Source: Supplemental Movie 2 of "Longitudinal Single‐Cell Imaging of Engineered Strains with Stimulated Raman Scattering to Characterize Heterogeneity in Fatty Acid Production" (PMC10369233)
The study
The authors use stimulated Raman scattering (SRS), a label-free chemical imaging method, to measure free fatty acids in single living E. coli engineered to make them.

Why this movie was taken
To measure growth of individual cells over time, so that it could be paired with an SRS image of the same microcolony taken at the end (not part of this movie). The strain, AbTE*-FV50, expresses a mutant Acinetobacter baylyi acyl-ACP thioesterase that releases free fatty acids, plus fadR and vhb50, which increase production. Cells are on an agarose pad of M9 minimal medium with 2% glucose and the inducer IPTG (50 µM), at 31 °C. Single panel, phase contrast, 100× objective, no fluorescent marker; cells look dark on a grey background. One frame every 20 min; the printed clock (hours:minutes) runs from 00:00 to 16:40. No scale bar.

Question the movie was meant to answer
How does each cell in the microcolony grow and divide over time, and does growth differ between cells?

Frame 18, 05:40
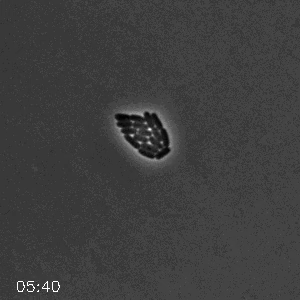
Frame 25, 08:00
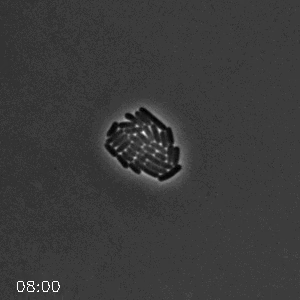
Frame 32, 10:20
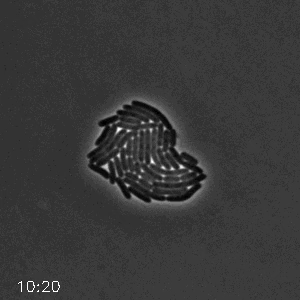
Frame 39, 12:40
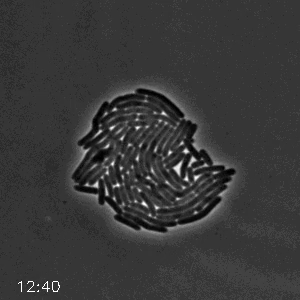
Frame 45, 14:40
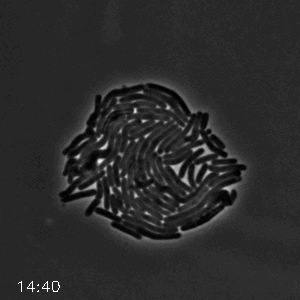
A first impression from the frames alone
One tip cell elongates slowly for hours without a resolved division. Frames show this cell as a short rod across the tip at 05:40. It lengthens about 3-fold by 12:40 with no resolved septum, while nearby edge cells divide. The colony area grows far more over the same period, so elongation is slow as well as division missing. Free pad beside it argues against crowding or local nutrient shortage. A rough trace through 04:00-05:00 suggests it is the hinge-side half of a rod that swung round, so it may not carry the founder's old pole, but this assignment is uncertain. Inference: an inherited state, such as high thioesterase expression, envelope stress or DNA damage, may be uncoupling this cell. If it is a high producer, it is the natural cell to look at in the paired SRS image.

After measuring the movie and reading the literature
Edge rod lengthens for hours without visibly dividing
One fatty-acid-making bacterium at the colony edge grew more than threefold in length over seven hours without visibly dividing while some edge cells divided, but a second edge cell did the same and the paper's own length plots show such cells.

The tests that would decide the cause cannot be run here: there is no membrane or DNA-damage marker, no phase-contrast wild type (Movie 1 does not resolve single cells), and fatty acid was imaged only at the end. What follows is therefore about behaviour, not mechanism.

The rod is real and easy to follow. Its mother swings round, constricts at frame 16 and has split by frame 17; the rod is the hinge-side half, and its hinge end was itself made by the division at frames 13-14, so it does not carry the founder's old pole. It lengthens from 15.2 to 50.0 pixels between 05:40 and 12:40, 3.3-fold, then stops, while the colony outline grows 9.1-fold. No gap like that at the junction with its neighbour ever appears along it. But the same profile overlooks a constriction that the eye sees in the mother, so a chain of cells with closed septa is not excluded.

Nearby edge cells do divide, as the first reader said. Of four outline cells at frames 18-20 whose fate I could read, two divided by frame 22 and two, the tip rod and a top-edge rod, did not visibly divide. The top rod is the more telling: its own sister divided by frame 22. Cells therefore differ one by one, and a uniform colony-wide switch does not fit. Nor is the tip rod unique. One edge cell in Movie 4 does the same; a case in Movie 3 is doubtful and not counted.

The paper already plots this behaviour. Fig. 5c follows 68 cells of this colony, and several traces rise to 6-12 micrometres without the drops that mark division; Fig. S17 shows the like for the other two colonies. The text does not discuss it in what I read. The rod is best seen as an early, ordinary member of that set.

The proposed inherited state is not supported: no lineage passing on non-division was shown. High production is possible but unproven. By eye the rod lies on the edge of a bright fatty-acid patch, yet the patch covers several cells, most of the longest traces in Fig. 5c are not high producers, growth rates do not differ, bulk growth is not reduced by induction, and the authors warn of signal from other cells.

Nearest known work is the paper itself; thioesterase strains are known to suffer membrane change and lysis (PMC3549993). A cheap next step is to ask in the authors' own tracks whether time since last division predicts end-point fatty acid.

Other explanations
(1) High fatty acid production blocks division (about 15%). For: by eye the rod falls on the outer side of a bright fatty-acid patch in Fig. 5b and turns granular late. Against: the patch spans several cells, most of the longest traces in Fig. 5c are not high producers, growth rates do not differ, the authors warn the signal may come from other cells, and bulk growth is not reduced at 50 uM IPTG (Fig. S16b). End-point only, so order is unknown. (2) Chain of cells with closed, unresolved septa (about 15-20%). For: the control misses a visible constriction. Against: no gap opens in about 7 h, while neighbours' gaps open within a few frames. (3) DNA damage/SOS or other spontaneous filamentation (about 15%): no marker; untestable here. (4) Local crowding or nutrient shortage (about 5%): the outer side is open pad. (5) Tracking swap (under 3%). Rivals 1, 3 and 4 are causes and can overlap with the best explanation, which describes only the pattern.

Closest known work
Nearest, opened: PMC10369233 itself, same colony, in which undivided length traces are plotted but not named. What is left as new is only the naming and frame-by-frame description of this rod. PMC3549993 (opened, passages only): E. coli releasing free fatty acids by another thioesterase; membrane changes and cell lysis in bulk; nothing on undivided single cells in the passages read. Abstracts only, not opened: PMC9095652 (a phospholipase variant causes SulA-independent filaments in E. coli), PMC5061873 (filaments without FtsZ), PMC11796413 (stringent response and polyphosphate control division). These show that E. coli filaments under many stresses, without linking to fatty acid release.

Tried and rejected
First area mask failed after frame 31. Assigning the rod to one Fig. 5c trace: not possible, my pixel scale (about 0.12 um/px) is rough. Placing the rod in Fig. 5b by registration: not possible, only by eye. The rod's sister: far end not resolved. Septum profile: misses early constriction; ambiguous for the top rod. My earlier wording of a colony-wide shift was too wide, since edge cells kept dividing. Wild-type comparison in Movie 1: cells not resolved. Nine literature searches found no direct precedent; absence there is weak evidence.

